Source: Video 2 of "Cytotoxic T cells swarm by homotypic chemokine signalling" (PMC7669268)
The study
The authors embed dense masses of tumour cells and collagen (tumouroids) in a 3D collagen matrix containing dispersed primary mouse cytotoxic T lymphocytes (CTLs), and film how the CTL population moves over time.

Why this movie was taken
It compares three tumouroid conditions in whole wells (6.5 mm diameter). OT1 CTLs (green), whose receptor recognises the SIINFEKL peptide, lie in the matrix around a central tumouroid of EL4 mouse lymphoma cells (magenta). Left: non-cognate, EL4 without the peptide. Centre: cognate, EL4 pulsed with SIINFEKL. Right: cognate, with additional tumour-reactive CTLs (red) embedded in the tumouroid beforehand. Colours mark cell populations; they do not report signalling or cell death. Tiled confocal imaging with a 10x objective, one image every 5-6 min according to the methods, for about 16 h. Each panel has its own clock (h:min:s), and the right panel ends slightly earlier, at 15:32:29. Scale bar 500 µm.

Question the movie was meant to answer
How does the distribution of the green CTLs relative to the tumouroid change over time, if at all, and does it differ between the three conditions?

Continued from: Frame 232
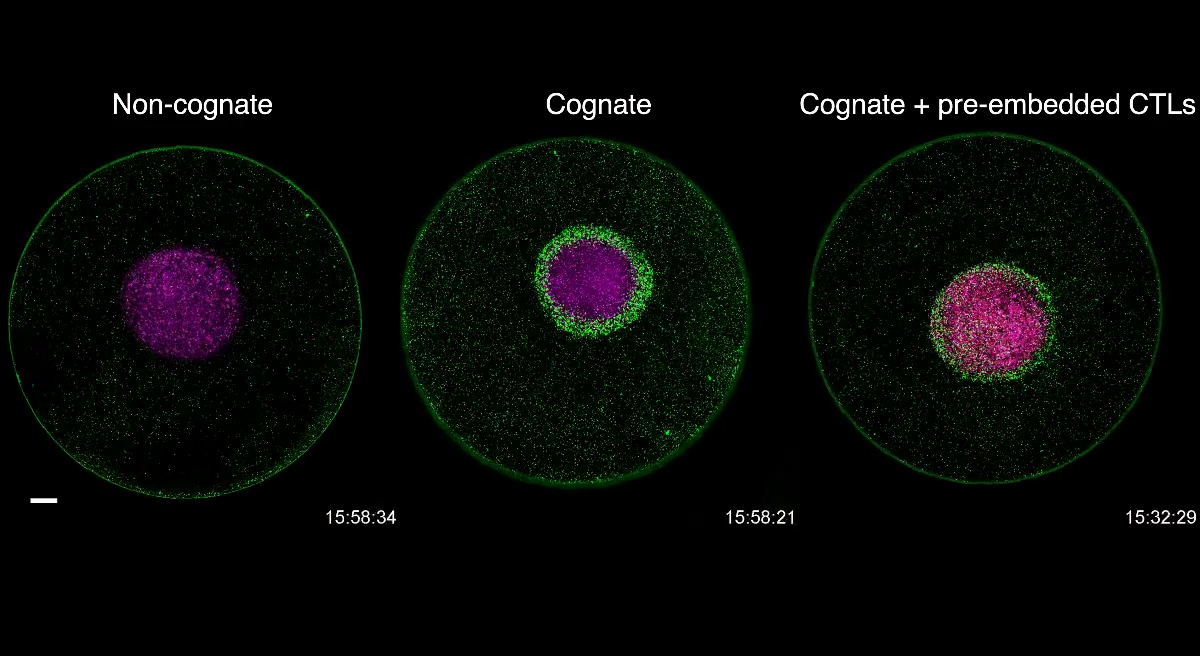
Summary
OT1 CTLs crawl through collagen, and those meeting SIINFEKL on EL4 cells can be held, kill and secrete chemokines. CTLs began scattered in all three wells, with only a faint broken rim at the pre-embedded tumour. Within 25-45 minutes, a broken rim formed on the cognate tumouroid; by 3:19 it was more continuous, and by 9:32 a dense collar. Its outer border stayed near the original tumour edge while its inner border moved in by about 15 µm per hour, ending roughly 250 µm deep. Accumulation ran at a fairly steady pace from about 3:19 to 11:37, then at about half that rate. It therefore largely occupies former tumour territory, and its depth does not by itself imply recruitment.

The pre-embedded well took a different course. Its rim began to strengthen after about 2 hours and stayed thinner, but from about 3-5 hours OT1 signal rose throughout the tumour, centre included, to about 2.5 times its starting level. A loose one-sided CTL patch, clear by about 2:15, persisted outside it. The non-cognate tumouroid never gained a collar.

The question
Matrix OT1 CTLs, initially scattered, progressively concentrate at both antigen-bearing tumouroids but not at the non-cognate one. The difference is present by 3:19, obvious by 9:32 and maintained to the end. CTL signal in the non-cognate matrix fades to about 40% by the end, but by less than a fifth by 3:19, so the early contrast is the safer one.

The two antigen-bearing wells differ in pattern more than in amount. Cognate CTLs stack in a deep peripheral collar; with resident CTLs they form a thin rim and spread through the mass. Rim and interior together gain about four fifths as much OT1 signal as the cognate well. The near-to-far balance of matrix CTLs also tips toward the tumour only in the pre-embedded well, mostly within 3 hours, which fits recruitment, although bleaching, focus and one-sided seeding could contribute.

The movie clearly answers whether distribution changes and whether antigen matters, for these wells. With one well per condition and signal in place of cell counts, it only suggests what resident CTLs do, and it cannot separate directed recruitment from random arrival and retention.

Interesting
1. The cognate tumour-dominated core narrows from about 2 mm to roughly 1.6 mm, and EL4 signal in the outer layer falls relative to the core, while the non-cognate tumouroid stays the same size or widens slightly. Antigen-dependent killing of the outer layer is likely but unproven; displacement or masking could contribute. A companion movie of the study does show propidium iodide-positive cells becoming more numerous over 3 hours in a cognate tumouroid containing CTLs. A death reporter here and perforin-deficient OT1 cells would test the link.

2. The cognate core still lacks a dense CTL front at 15:58. Repeated engagement may stall CTLs at the margin, or dense tissue may block them. I am moderately sure of the pattern, but single-plane imaging could miss deep cells. Sections, z-stacks and mixed peptide-pulsed and unpulsed tumouroids would help.

3. OT1 signal fills the pre-embedded tumour without an advancing front. Residents may open paths by killing, use up targets that would stall newcomers, or attract them; entry from above or below the plane would also look frontless. Some overlap with the residents' own signal is possible, but that signal changes little after 3 hours while OT1 signal more than doubles. Replicates with killing-deficient residents, z-stacks, tracking and chemokine-receptor blockade could separate these.

